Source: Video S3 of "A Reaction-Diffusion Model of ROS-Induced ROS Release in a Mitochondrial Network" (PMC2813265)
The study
The authors build computer models of a network of heart-cell mitochondria that influence their neighbours through diffusing superoxide, and compare the simulations with imaging of isolated heart muscle cells.

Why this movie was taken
It is an experimental recording to set beside the model's predictions about how mitochondria in one part of a network relate to those elsewhere. It shows a pair of joined ventricular myocytes from dog, loaded with TMRM, a dye that reports mitochondrial inner membrane potential (bright when mitochondria are polarized, dimmer when they depolarize). There is one panel, in a black-red-yellow-white intensity scale. The junction between the cells is marked by an arrow in the paper's figure, but no arrow is visible in the first and last frames. Images were taken every 1 s; the printed clock runs from 0 to 975 s. About half of the frames may be duplicates. No scale bar is given. The paper does not state the treatment or trigger for this recording.

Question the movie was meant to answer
Does mitochondrial membrane potential change over time in these cells, and if so, where, and does the area involved stay the same?

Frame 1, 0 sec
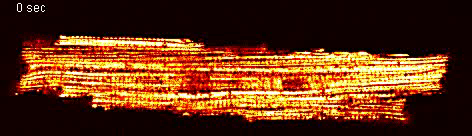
Two dog ventricular myocytes, still joined, keep their mitochondria packed in long rows between the contractile myofibrils, and nearly all of these mitochondria are polarized at the start. The respiratory chain pumps protons out across each inner membrane, and the resulting voltage drives ATP synthesis for contraction. TMRM, a permeant cation, accumulates in the matrix according to that voltage, so the bright rows running lengthwise through both cells, beaded at roughly the scale of single mitochondria in the close-up, report energized organelles.

Dark lines between rows are probably myofibrils, and two dim patches along the midline may be nuclei, which hold no mitochondria. Some strands along the margins and the lower edge are fainter, which could mean lower potential, but fewer mitochondria in focus would look the same. No region is clearly depolarized as a block, and the junction cannot be placed from this frame.

In other work on cardiac myocytes, a stressed mitochondrion that releases superoxide can trigger inner membrane channels in its neighbours, so that depolarization spreads through the network and can oscillate. The recording tests whether potential is lost here, where, and whether the same group of mitochondria is involved each time. The brightest rows are near the top of the scale, so small losses there could be hidden.

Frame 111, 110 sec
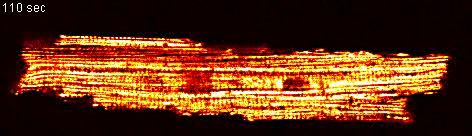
Mitochondria at the blunt end of the pair lose inner membrane potential together at 44 s and rebuild it within about 5 s, the first grouped failure of the recording. Their rows, continuous at 42 s, break into bright clusters over a weaker, diffuse TMRM signal across about the outer quarter of the pair, as expected if dye leaves depolarized matrices for the cytosol while some neighbours keep their voltage. By 50 s most rows have re-formed, so the membranes were not permanently damaged: the leak closed and respiration restored the gradient. Superoxide passing between neighbours could have coupled them, but TMRM does not report it.

Elsewhere the mitochondria hold their potential. The slower changes around 40 s and from 70 s fit a tilt of the cells through the imaged plane: rows along the upper margin of the opposite end dim as those in the stepped lower corner beside the blunt end brighten, and they do so as mirror images without breaking up. A midline patch gains a sharper outline at the same times, which strengthens its reading as a nucleus.

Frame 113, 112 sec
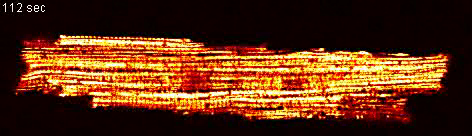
No mitochondrial group can be shown to lose membrane potential between 110 and 112 s; the cells most likely tilt back through the imaged plane. Rows in the stepped corner fragment over a diffuse TMRM signal, which by itself would suggest depolarization. In the same 2 s, however, rows along the upper margin of the opposite end brighten and the presumed nucleus loses its sharp outline, the reverse of the shift seen around 70 s. The corner also looked dim and ragged at about 20, 56 and 66 s, each time with that far margin bright, so its mitochondria were probably leaving focus.

The corner is somewhat dimmer than the tilt alone would predict from the earlier swings, so a small real loss there remains possible. A pair of spots at its edge stays bright, which fits either mitochondria that kept their voltage or organelles lying higher in the plane. The blunt end, whose mitochondria did fail around 44 s, stays polarized now. Any corner failure is therefore out of step with that group, and no spreading signal is visible.

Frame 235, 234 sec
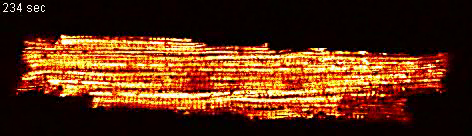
The blunt-end mitochondria go through three brief depolarizations, each followed by repolarization. Their rows break into clusters at 133 to 138 s, 201 to 207 s and from 230 s, each time within about 2 s, and re-form about 5 s later; at 234 s the rows farther in are already returning while the tip is still weak. The group grows: about the outer quarter of the pair fails at 134 s, as at 44 s, and about the outer third at 204 and 232 s. Fast, shared loss with quick reversal fits inner membrane channels opening in many coupled organelles and then closing. Recruitment by superoxide could explain the growth but is not reported here.

The stepped corner does not fail with the blunt end at 134 or 204 s, when its rows remain visible. Its slower brightening and dimming continue to mirror the upper margin of the opposite end, so most of this is tilt through the imaged plane. At 230 to 234 s the corner dims as the far margin brightens and the nearer nucleus loses its outline; some real loss may be mixed in, because the blunt end is failing then too.

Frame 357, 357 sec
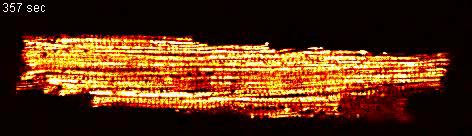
The blunt-end mitochondria now oscillate, failing and recovering five more times before all their rows are continuous at 357 s. Losses run at about 243 to 247, 259 to 265, 286 to 290, 314 to 318 and 336 to 341 s, so they begin 17 to 28 s apart and last only 4 to 5 s. Each is abrupt, within about 2 s, and respiration then rebuilds the voltage. All reach about the outer third of the pair and stop there, so the oscillating group has a fairly constant size in this interval. Bright mitochondria remain scattered among depolarized neighbours; they probably kept their voltage and may have taken up TMRM released nearby.

The stepped corner dims as the blunt end fails at 243 to 249 s, regains only thin rows between about 262 and 300 s, and is almost uniformly dim at 357 s; its spot pair fades too. The upper margin of the opposite end brightens over the same period, so the corner is probably sinking out of the imaged plane, although sustained depolarization there could look the same. Its steep inner edge therefore need not be a barrier between mitochondria.

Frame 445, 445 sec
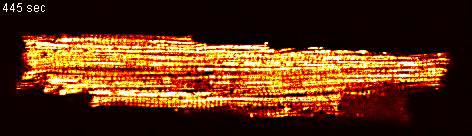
The blunt-end mitochondria complete two more brief cycles and then stay polarized for the rest of the interval. Their rows break into clusters at 362 to 367 s and again at 386 to 391 s, each time over about the outer third of the pair, and re-form within several seconds. Both losses are as deep and as wide as the one at 336 s, so the oscillating group keeps its size. From about 400 to 445 s the rows remain continuous, a much longer pause than the usual 20 to 30 s. The trigger probably failed to reach threshold in that time, perhaps because scavenging kept up with superoxide, but neither is reported here.

The stepped corner loses its last faint rows and keeps only a diffuse signal. A short beaded row at its inner edge dims around 373 to 381 s, between the blunt-end losses, and returns by 401 s. The lower rows and a lengthwise band in the opposite half dim and return with it, so a shift of the imaged plane explains this better than coupling to the blunt-end cycle. It leaves open whether the corner mitochondria are depolarized or simply out of focus. Most other rows hold their potential.

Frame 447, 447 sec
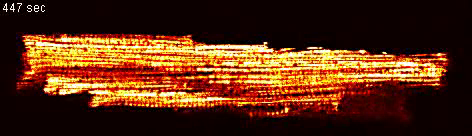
No group of mitochondria can be shown to lose membrane potential here; both cells appear to shift together through the imaged plane. Within 2 s, a strongly polarized lengthwise row near the lower margin breaks into fragments and the strands above it weaken. A lengthwise band in the opposite half dims in the same step, although that half has not taken part in any blunt-end loss, while rows along the upper margin become slightly brighter. A mitochondrial depolarization passing between neighbours would not be expected to appear in both halves at once and leave the blunt end between cycles, where the rows are still continuous and polarized.

Thin rows appear beside the fading one and a chain of beads stands out along the lower edge, as expected if different organelles have come into view through slight cell movement or focus drift. The stepped corner dims a little further in the same step, which suggests that its low TMRM signal is at least partly due to lying outside the plane. Persistent loss confined to one half would be needed to argue for real failure in the lower rows.

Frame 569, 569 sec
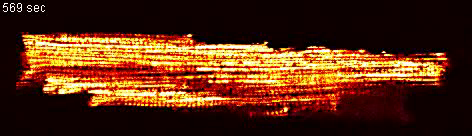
The oscillating mitochondrial network recruits a far larger group of organelles, and the failure can be followed as it spreads. Two ordinary cycles come first: the outer third breaks up at 460 to 466 s and 496 to 502 s and recovers quickly. At 545 s rows in the same outer third fail again while those nearer mid-pair are still continuous; by 547 to 549 s the loss has reached about mid-pair, just over half the length of the pair, and includes the lower rows beside the stepped corner. This order fits each failing mitochondrion triggering its neighbours, with superoxide a plausible messenger that TMRM does not report.

The failure also lasts about 15 s instead of 5 s. By 561 s the middle rows have re-formed while the tip still shows only clusters, and by 569 s almost all are continuous, so respiration rebuilt the voltage. Bright clusters probably resisted depolarization and may have taken up released dye. The opposite half stays polarized, perhaps because the cell junction limits spread, though its position is unknown. The corner stays dim, for reasons these images cannot settle.

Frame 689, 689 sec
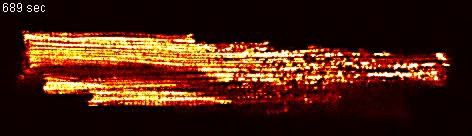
Mitochondria in the blunt-end half now show two kinds of failure, one wide and sustained, the other small and brief. From 598 s the loss spreads from the outer third to about mid-pair within some 2 s, lasts about 15 s and is reversed by 617 s. At 632 to 638 s only the outer third fails, for about 5 s, as in the early cycles. At 685 s the outer rows break up again, and by 687 to 689 s the loss has reached mid-pair. The starts are 34 to 53 s apart. Extent and duration change together, as if the failure either stays local and is quickly reversed or crosses into a wider network that takes longer to reset.

Both wide losses stop at about mid-pair, where a bright lower row ends abruptly and rows beyond stay polarized. This supports the idea that the cell junction blocks the signal, perhaps superoxide. Some bright and dark clusters recur in the same places, so resistance probably belongs partly to particular mitochondria. The lower rows lose most of their TMRM in the 685 s loss. The stepped corner stays faint; depolarization and loss of focus cannot be separated there.

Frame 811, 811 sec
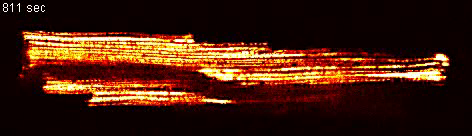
The mitochondria in the blunt-end half repeat the wide, sustained failure at a fairly regular pace. The loss already under way at 689 s ends at about 700 s in the middle rows and several seconds later at the tip. Two more begin at 730 and 781 s, 46 and 51 s after the losses before them; each spreads from the outer third to about mid-pair within roughly 2 s, lasts 17 to 19 s, and is followed by repolarization, so respiration can still rebuild the voltage. The brief, local failures do not appear in this interval. The same dark pocket and much of the same pattern of bright clusters return in both losses, so individual mitochondria probably differ in how readily their channels open.

The lower rows beside the stepped corner follow the rhythm with a weak TMRM signal: they are visible at 709 to 727 s, break into specks in the 730 s loss, and return thinly by 751 s. They are nearly lost again at 811 s, but rows in the opposite half dim at the same moment, so a plane shift probably contributes there. The opposite half otherwise stays polarized, as expected if the cell junction limits spread.

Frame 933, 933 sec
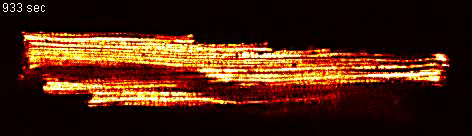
The mitochondria in the blunt-end half go through two more wide, reversible cycles while those in the opposite half stay polarized. The losses begin at 834 and 901 s, 53 and 66 s after the ones before them, so the rhythm slows a little. Each appears in the outer third and reaches about mid-pair roughly 2 s later, which fits relay between neighbouring mitochondria, and each lasts about 19 s, slightly longer than the first wide losses. A longer open state could mean that superoxide or its by-products take longer to clear, but neither is reported. The rows are continuous between the losses and have re-formed by 933 s; both losses stop at the usual mid-pair limit, in keeping with a cell boundary there.

The prone pocket darkens in the same place beside recurring bright clusters, so individual mitochondria probably differ in how easily their channels open. Clusters stay bright at 913 s, perhaps because they took up TMRM from failing neighbours. The lower rows are weakly visible at 831 s, break into specks in each loss and return thinly by 933 s, so they still belong to the oscillating network. The stepped corner stays faint.

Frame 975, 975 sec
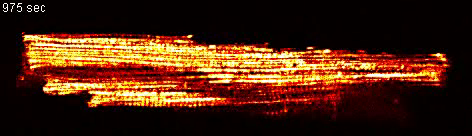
The mitochondria in the blunt-end half go through a last wide cycle, 52 s after the previous one. Their rows are continuous through 951 s. At 953 s they have broken up in the outer third while those nearer mid-pair are still largely intact, and by 955 s the loss has reached the usual limit, so the failure crosses to mid-pair in about 2 s, the same order and speed as in the earlier wide losses. Relay from each depolarizing mitochondrion to its neighbours, probably through superoxide, would produce this, but TMRM does not report the messenger.

Bright clusters among the failed organelles again suggest resistant mitochondria taking up released dye. The rows stay broken for about 19 s. Repolarization begins in the middle of the affected area at about 971 s, reaches the inner limit 1 to 3 s later and is still incomplete at the tip at 975 s, so recovery is staggered too. The stepped corner stays faint.

The opposite half stays polarized, still consistent with the junction stopping the spread. Across the recording, the area involved grew from the outer quarter to the outer third, then jumped to just over half of the pair and mostly settled there.

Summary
Cardiac mitochondria hold an inner membrane voltage by pumping protons through the respiratory chain, and TMRM gathers in the matrix accordingly. Both joined myocytes start with nearly all rows polarized. Mitochondria at the blunt end then fail and recover 22 times. Fourteen losses are brief, 4 to 6 s, and local: about the outer quarter of the pair at 44 and 133 s, and about the outer third from 201 s onward, mostly 14 to 36 s apart (the last of these at 632 s). Eight are wide and sustained, 15 to 19 s, and reach about mid-pair; they begin at 545, 598, 685, 730, 781, 834, 901 and 953 s, mostly about 50 s apart. Each wide loss starts in the outer third and reaches mid-pair about 2 s later, as expected if failing mitochondria trigger their neighbours. Superoxide is a plausible messenger but was not measured. Reversal shows that respiration can still restore voltage. The opposite half takes no visible part, perhaps because the cell junction stops the spread.

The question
Membrane potential clearly changes over time, in the half of the pair containing the blunt end. The area does not stay constant: it grows from about a quarter to a third of the pair's length, then jumps at 545 s to just over half and returns to nearly the same limit in each wide loss, with one small loss in between at 632 s. The stepped corner, the lower rows and a lengthwise band in the opposite half also fade over minutes. They do so largely in shared steps while the opposite upper margin brightens, so tilt through the imaged plane is the likelier cause; sustained depolarization of the corner is neither shown nor excluded. The movie does not identify the trigger, the messenger or the junction's position.

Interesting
First, losses come in two kinds with no overlap in duration: local ones of 4 to 6 s and wide ones of 15 to 19 s. A published model driven by hydrogen peroxide build-up predicts that extent grows from wave to wave and, like the experiments it cites, that depolarizations lengthen [PMC7519669]. Here extent and duration instead switch together, as if crossing a threshold. Fairly sure of the pattern, unsure of the cause; imaging glutathione or hydrogen peroxide with TMRM would test whether scavenging collapses just before 545 s.

Second, the spread takes about 2 s in all eight wide losses, and recovery is staggered as well: the middle of the area repolarizes first, the inner limit 1 to 3 s later, and the tip usually last. The same model predicts that the last mitochondria to depolarize recover first [PMC7519669], which the order here does not simply follow. Moderately sure, given sampling every 2 s; faster imaging would settle it.

Third, the same bright clusters and dark pocket return from loss to loss, so mitochondria may differ in antioxidant capacity or channel threshold. Sure of the recurrence, unsure of the cause, since released dye can brighten survivors. Tracking single organelles with a redox sensor, then blocking the channels, would help.

